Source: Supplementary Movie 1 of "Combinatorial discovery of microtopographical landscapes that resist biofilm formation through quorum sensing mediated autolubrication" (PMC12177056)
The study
The authors screen 2176 micropillar patterns embossed into polymer for their effect on bacterial attachment, and track single Pseudomonas aeruginosa cells on selected patterns and on flat polymer.

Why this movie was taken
It shows P. aeruginosa PAO1 on one selected polystyrene pattern, TopoUnit 881, about 2 min after the bacteria were added; companion movies show another pattern and a flat surface. Imaging is differential interference contrast (40x objective) at 37 °C without flow, after pre-conditioning the surface with medium containing 10% human serum. Single panel. The pillars (10 µm tall, with channels about 2 µm wide) were removed by dividing by the median image; yellow outlines mark their positions. Coloured lines are the tracked paths of individual cells, with colour indicating track speed (no colour key in the frames). Frames were taken every 20 ms, 1000 in all, about 20 s; the printed clock runs from 00:00:00 to 00:00:19. Scale bar 20 µm.

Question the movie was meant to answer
How do individual bacteria behave on this pattern soon after they are added, where are they relative to the pillars, and which of them move or stay in place?

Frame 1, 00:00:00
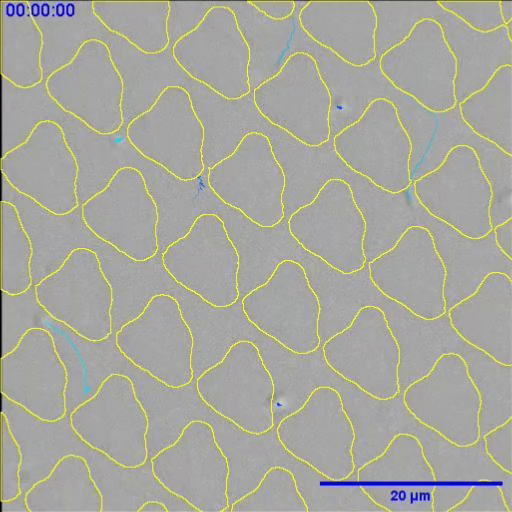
*Pseudomonas aeruginosa* is a rod-shaped bacterium that swims with a single polar flagellum, alternating forward and reverse runs with pauses. Its flagellum and type IV pili also help it sense and hold surfaces; early attachment, often by one pole, is usually reversible. Here PAO1 cells explore serum-conditioned polystyrene whose 10 µm pillars leave a connected network of narrow passages and wider junctions. About 2 min after addition, the cells are at the arrival stage, well before growth or biofilm formation could matter. Over 20 s, the movie tests whether they swim through, linger or stay in place.

The few visible cells lie in the spaces between pillars and already show two kinds of behaviour. Three long, smooth paths, roughly 5–10 µm, follow the open spaces, one threading a tight gap between neighbouring pillars. Without flow, this fits flagellar swimming guided by the walls. Other tracks are compact: two cells barely move, one of them beside a pillar wall, another stays near a pillar corner, and a short, jagged track sits at a narrow gap. These cells could be attached, tethered by a pole or temporarily trapped; one frame cannot distinguish these. Because the paths may be drawn for a longer interval than this instant, they do not yet give speed or direction, and cells outside the focal plane may be missed.

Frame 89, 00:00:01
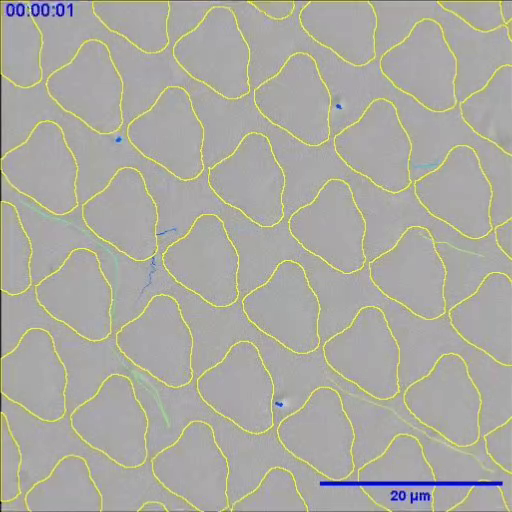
Swimmers and lingering cells now separate clearly. One swimmer leaves a tight gap, crosses the junction and turns along the next pillar at roughly 20–30 µm/s. Another runs about 20 µm through the lower channels at roughly 50 µm/s. Elsewhere, *P. aeruginosa* runs have been measured near 60 µm/s in liquid, with slower oscillating cells near 12 µm/s [PMC6759568], so both fit flagellar swimming, and the channels leave room for full-speed runs. The curved paths follow the walls, so the pillars probably steer cells without capturing them at each contact.

Contact can still interrupt a run: another path ends in a tight cluster against a pillar, then disappears, consistent with a brief pause followed by departure or loss from focus. Two cells beside pillars stay put throughout, suggesting attachment or tethering. At the pillar corner, a long path begins or ends while a nearly stationary cell remains, perhaps two cells meeting.

The jagged-track cell I listed as possibly attached is motile: it moves about 5 µm in 0.6 s, too fast for diffusion or pilus-driven twitching, so probably slow or hindered swimming.

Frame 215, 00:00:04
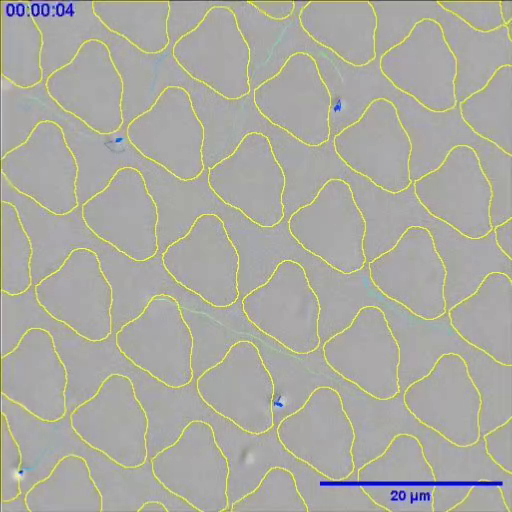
Swimming and surface contact now alternate, apparently within one cell's path. A swimmer slows in a junction, runs along a pillar at roughly 40 µm/s, is held for about 0.2 s where the wall narrows to a gap, then passes through and runs on at about 20–30 µm/s. It is held again for about 0.3 s at the next gap before ending in a compact track against another pillar, at the lower left. So a stall does not commit the cell: reorientation, perhaps a flagellar reversal, could free it. The jagged-track cell had ended at the first gap just before, so the two identities could be confused.

Another cell crosses more than 20 µm along pillar flanks without an obvious stop, so contact does not always slow cells.

The three lingering cells remain, but two beside pillars now trace small fans about 1 µm across. This favours pivoting on a tethered pole over firm whole-body attachment, though DIC does not show the tether. Beside the third, a new path and loop are drawn, but paths run ahead of the cells; no second cell is beside the resident yet.

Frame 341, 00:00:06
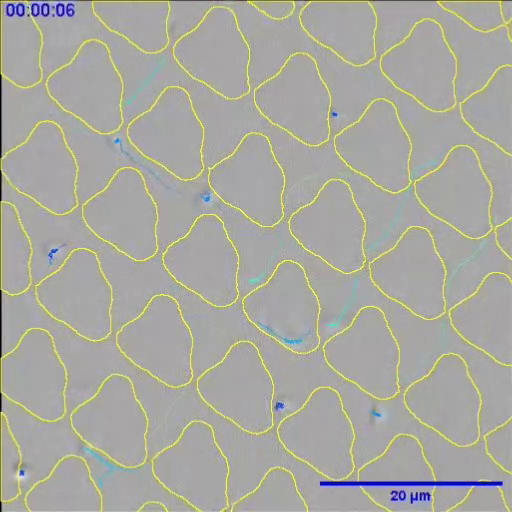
More cells now linger at pillar margins than before, while swimming continues through the channels. One arrives between lower-right pillars by a short path and remains for almost 2 s; another enters a junction near the earlier corner resident and stops by a pillar; a third wanders over 2–3 µm without settling. These look like arrests after swimming, probably from surface contact, but a few seconds do not establish adhesion.

Stopping remains reversible: a cell held upstream of the corner resident for about 1 s disappears as a fast path runs past that resident, probably by resuming its swim. The resident stays, which supports my earlier two-cell reading.

The beside-pillar cell nearer the top stops tracing its fan and is confined to a spot, suggesting tighter contact or a motor pause; the lower one still jiggles. The swimmer that ended at the lower left stays put throughout. An arc inside one outline suggests a cell above the pillar, or optical displacement.

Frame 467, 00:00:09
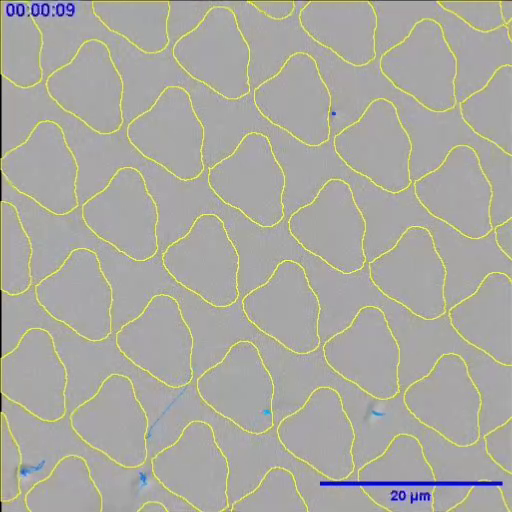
The lingering population turns over: several cells that looked settled are gone, so much early contact here may be reversible. My earlier corner resident is among them, so its staying was only temporary. It leaves abruptly at tens of µm/s and reaches the cell stopped in the next junction; one cell then runs on and the other is lost, so I cannot tell which continues. The combined route covers more than 20 µm in under a second, halts against a pillar beside a narrow gap for about 1 s, passes through, and slows again in the next junction. That is swimming broken by wall stops, probably freed by flagellar reversal or reorientation.

The lower beside-pillar cell vanishes from its site within a few frames, with no swimming path away; it may have detached or dropped out of focus. Later, a track jiggles just inside that pillar's outline, possibly the same cell displaced. The left-hand wanderer vanishes too, by swimming off or losing focus.

Another swimmer loops in a junction, then runs to the lower-left resident's site, where the two identities become ambiguous. Only the upper beside-pillar cell, confined to a spot, and the lower-right arrival, swinging slightly, clearly hold position throughout. Other swimmers still curve around pillars without stopping.

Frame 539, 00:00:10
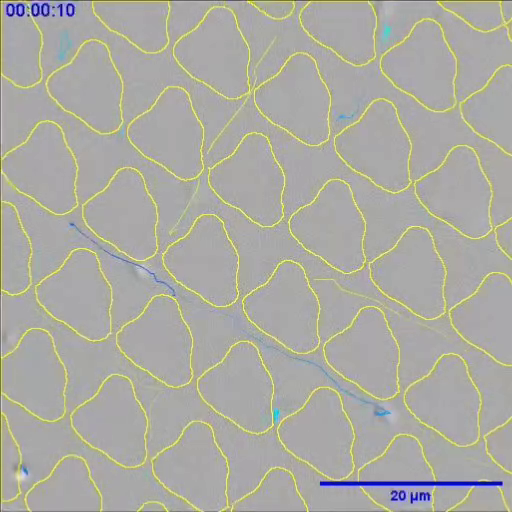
Release outpaces settling in this interval. The upper beside-pillar cell, confined to one spot for seconds, leaves its wall and moves about 5 µm toward the next junction. Its stillness therefore did not mean lasting adhesion, as my "tighter contact" reading might have implied; a flagellar motor restart or a broken polar contact could have freed it. A cell then jiggles between pillars farther along, possibly the same one.

Near the lower edge, one lingering cell also runs off along a neighbouring pillar, while the cell in the far left corner stays. The lower-right resident is still at its site; a long path now joins it, but paths can be drawn ahead of the cells, so departure is not yet shown.

Meanwhile a swimmer loops about 3 µm wide in a left-hand junction, then follows a pillar wall. Others take smooth paths of 15–25 µm, one through two tight gaps, without lingering. Gaps still hold some cells briefly, so whether a cell stalls probably depends on its approach angle and flagellar state as well as the passage.

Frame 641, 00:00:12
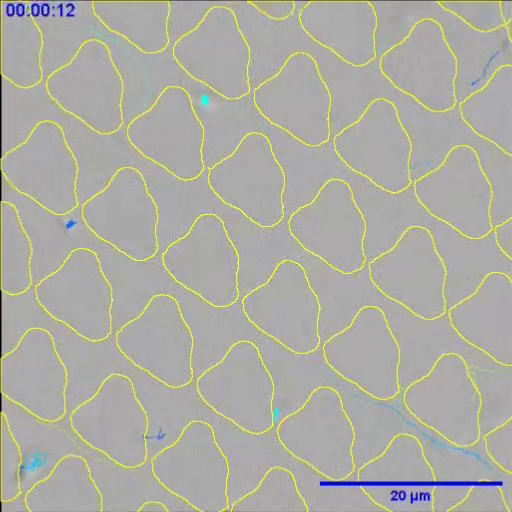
Residency now passes from one cell to another: pillar-side stops are vacated while new ones form elsewhere. The lower-right resident's departure, uncertain before, is now supported. Its site empties at the start of this interval, and a cell then runs back along its path for about 30 µm in roughly half a second, near 60 µm/s, before it is lost from view. A cell that had held for about 6 s can therefore return at once to full-speed swimming, so its motor had not been lastingly disabled by contact.

Two swimmers stop. One runs along a pillar flank at roughly 20 µm/s into the left-hand junction, then stays just outside a narrow gap for about 1.5 s, first confined, then jiggling over about 1 µm. That would fit a polar tether or hindered swimming against the wall, not firm adhesion. Another probably crosses some 30 µm diagonally from the right, then halts beside an upper pillar and holds for at least 0.7 s.

By the far-left resident, a second compact track spreads over about 3 µm, so this resident may be loosening or have a visitor. One compact track persists at a lower gap. Overall, release no longer clearly outpaces settling.

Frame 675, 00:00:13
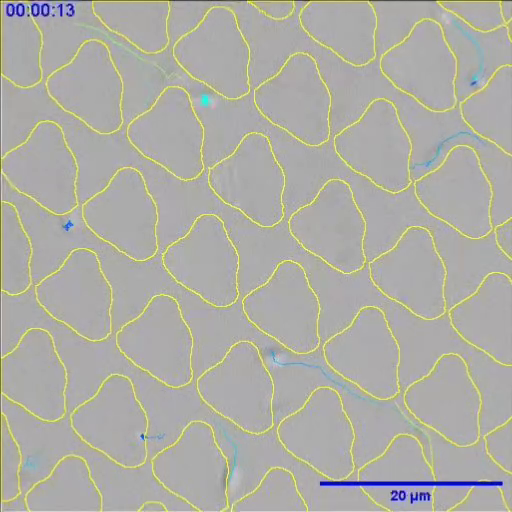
Wall stops persist for some cells while swimmers keep passing them. The resident beside the upper pillar has not moved, extending its hold to well over a second, and the left-hand cell outside its narrow gap still jiggles over about 1 µm. This still fits local surface contact, but not proof of adhesion.

One swimmer comes from the lower right, skirting pillar flanks at roughly 30 µm/s, then slows as it nears the next pillar's wall. Its path was drawn before it arrived, so drawn tracks can precede the cells. Another enters at the upper right and has slowed or stopped beside a gap. A slow cell with a jagged track now sits compactly against a pillar wall, probably hindered there.

The far-left resident and the lower-gap cell fade from view, through departure or loss of focus. A faint, untracked cell also appears briefly in the left junction, so cells changing depth are probably missed, and "vanishing" need not mean swimming away.

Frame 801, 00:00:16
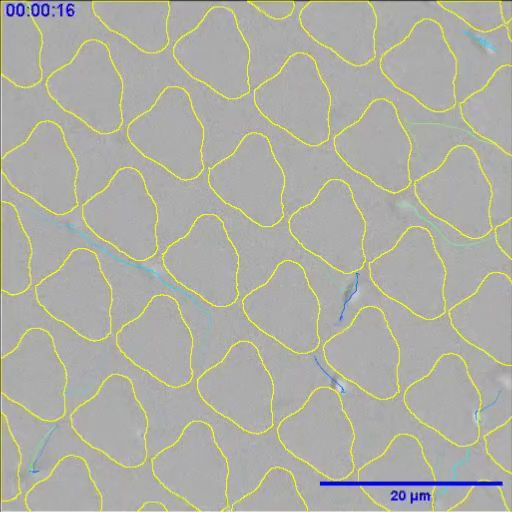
Release dominates this interval, and the holds again prove temporary. The upper-pillar resident stays put for roughly 3 s in all, then peels off its wall and swims away up the channel. Such an abrupt restart after near-stillness suggests a flagellar motor restart or a broken polar contact, without distinguishing them. The jiggling cell outside the left gap and the lower-left wall cell also lose their tracks, but faint shapes persist at both sites, so they may have left focus rather than swum off.

The swimmer that slowed after arriving from the lower right pauses for about half a second, then apparently heads back the way it came, consistent with a run reversal in a narrow passage. Another rounds a pillar at about 20 µm/s, heading for the vacated left gap.

Near the upper-right gap, a cell wanders over a few micrometres. Right of centre, two cells pause briefly near pillar walls and then move off; the first travels at about 12–15 µm/s and the second is only just starting. That is slower than the long runs but well within swimming range, so these are hesitations of motile cells rather than attachment.

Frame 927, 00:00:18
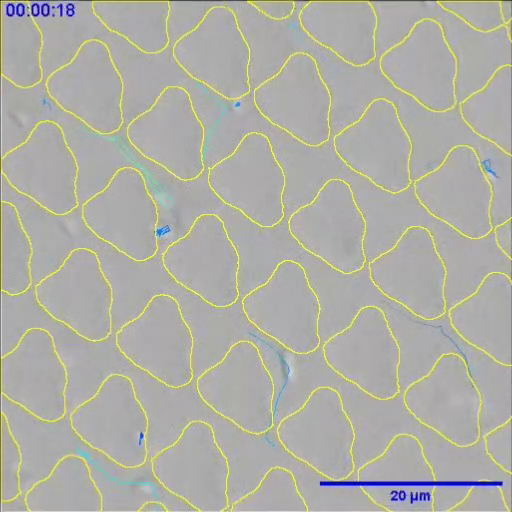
Settling regains ground in this interval: several cells are now held at pillar margins while swimmers keep passing. The lower-left wall cell is tracked again at the same spot and stays for about 2 s. It probably never left, so its hold exceeds 5 s and I overstated release in my last note.

A newly tracked cell near the right edge also holds for about 2 s, swinging over 1–2 µm. Beside the left-hand pillar, another stays for over 1 s, first confined, then jiggling more widely. This fits loose polar contact or hindered swimming better than firm adhesion. One cell stops at an upper pillar's tip and barely moves for nearly 1 s, but another on a right-hand pillar loses its track after a similar hold. Of the two hesitating cells right of centre, one probably slips through the narrow gap and pauses beyond it while the other swims off along the next pillar; they come close, so their identities may swap.

Meanwhile, a swimmer clears a tight lower gap at about 20 µm/s. Near the left-hand resident, one cell runs down the channel while a second crosses the junction toward it, so the doubled path there, partly drawn ahead, may come from two cells and not only from one reversing.

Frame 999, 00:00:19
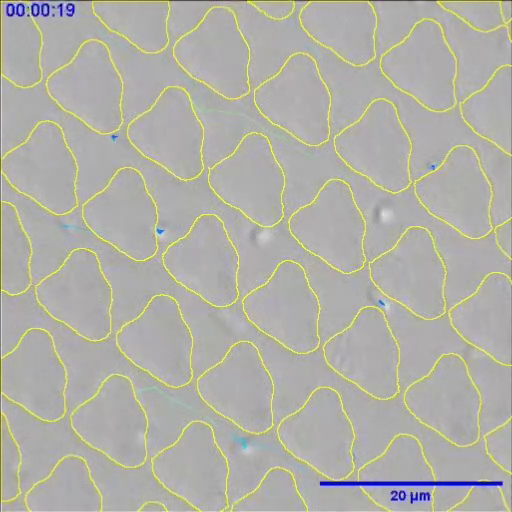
Several swimmers stop while others leave, so the movie ends with arrival and release still in flux. One cell follows pillar flanks from the lower right, halts in a tight gap and holds for nearly a second. After the two cells met near the left-hand resident, one runs back up the channel and settles at the upper-left pillar tip, the corner vacated seconds earlier; whether it reversed or the other took over is unclear. A right-hand pillar margin that had lost its cell also holds one again, faintly, for about 1 s. The left-hand pillar cell stays throughout as its jiggle shrinks to a spot, suggesting closer contact or a quieter motor. The lower-left wall cell loses its track, but a shape remains, so it probably persists after about 7 s.

Contact elsewhere is brief: the upper pillar-tip cell shifts about 2 µm off the tip just as a swimmer passes within about 2 µm, then is lost; displacement by that swimmer is only a guess. The right-edge cell is also lost. Meanwhile, one cell crosses the upper channels at perhaps 50 µm/s, so the pillars do not prevent fast swimming.

Overall, cells stop mainly at pillar margins and gaps and many leave, after anything from a fraction of a second to about 10 s; 20 s cannot establish lasting attachment.

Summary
*P. aeruginosa* explores this pattern by swimming, probably flagellar, through the channels, broken by stops at pillar walls and gaps. At 0 s, some cells already travel the open spaces while others hold beside pillars. By 1–4 s, swimmers curve along pillar flanks at about 20–50 µm/s; one is held for only 0.2–0.3 s at each of two gaps, then continues. At 6 s, more cells linger at pillar margins, but between 7 and 12 s several leave or are lost after holds of about 6–10 s; one then runs some 30 µm at about 60 µm/s. New stops form at 12–13 s, and an upper-pillar cell restarts abruptly at about 15 s after 3 s of near-stillness. At 17–19 s, new cells hold at walls, tips and gaps while others pass at up to about 50 µm/s. Early contact therefore looks dynamic, with no steady accumulation. Motor pauses, reversals or weak polar tethers could explain the stops and restarts, but neither flagella nor pili are visible.

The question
The movie answers this partly. Nearly all clear cells lie in the spaces between pillars, swimming through channels and junctions and stopping mainly at pillar margins and narrow gaps. Because the channels are so narrow, almost any stop is within a micrometre or two of a wall, so nearness alone does not prove that walls capture cells. Holds followed to their end lasted from a fraction of a second to about 10 s; one wall cell was probably still present after about 7 s, and lost tracks leave some fates unknown. The movie cannot establish lasting attachment, and focal depth hides some cells. In the companion movies, one cell on the flat surface and one beside a pillar of the other pattern stay within about 1 µm for nearly the whole 20 s, longer than any hold seen here. These are single cells in single fields, so they suggest a comparison without measuring an effect of the pattern.

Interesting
1. Some stopping sites are reused. The upper-left corner holds one resident for the first 7 s and another cell at 19 s, and a right-hand pillar margin holds cells at about 17 and 19 s. Some geometries may trap cells repeatedly, or serum deposits may make local sticky spots, but chance is possible with so few cells. Confidence is low. Longer occupancy maps, compared with simulated swimmers and with surfaces lacking serum, would test this.

2. Nearly still cells restart abruptly, and some jiggle over about 1 µm first. This could reflect flagellar motor pauses, reversals or a breaking polar tether. In soft agar, confined *P. aeruginosa* pause while the flagellum keeps swinging, then reorient and escape [PMC13188907], so confinement without adhesion could also do this. I am confident of the restarts, but not of their cause. Labelled flagella and pili, plus *pilA* and motor or chemotaxis mutants, would separate these.

3. Rounded, untracked shapes appear in junctions at 19 s. They may be cells outside focus or rods standing end-on, so tracks may undercount cells and treat depth changes as departures. Pillar texture also strengthens after about 16 s, so a small focus or alignment shift may have made them visible. Confidence is moderate for missed cells, low for upright ones. Rapid three-dimensional fluorescence or holographic tracking would test this.

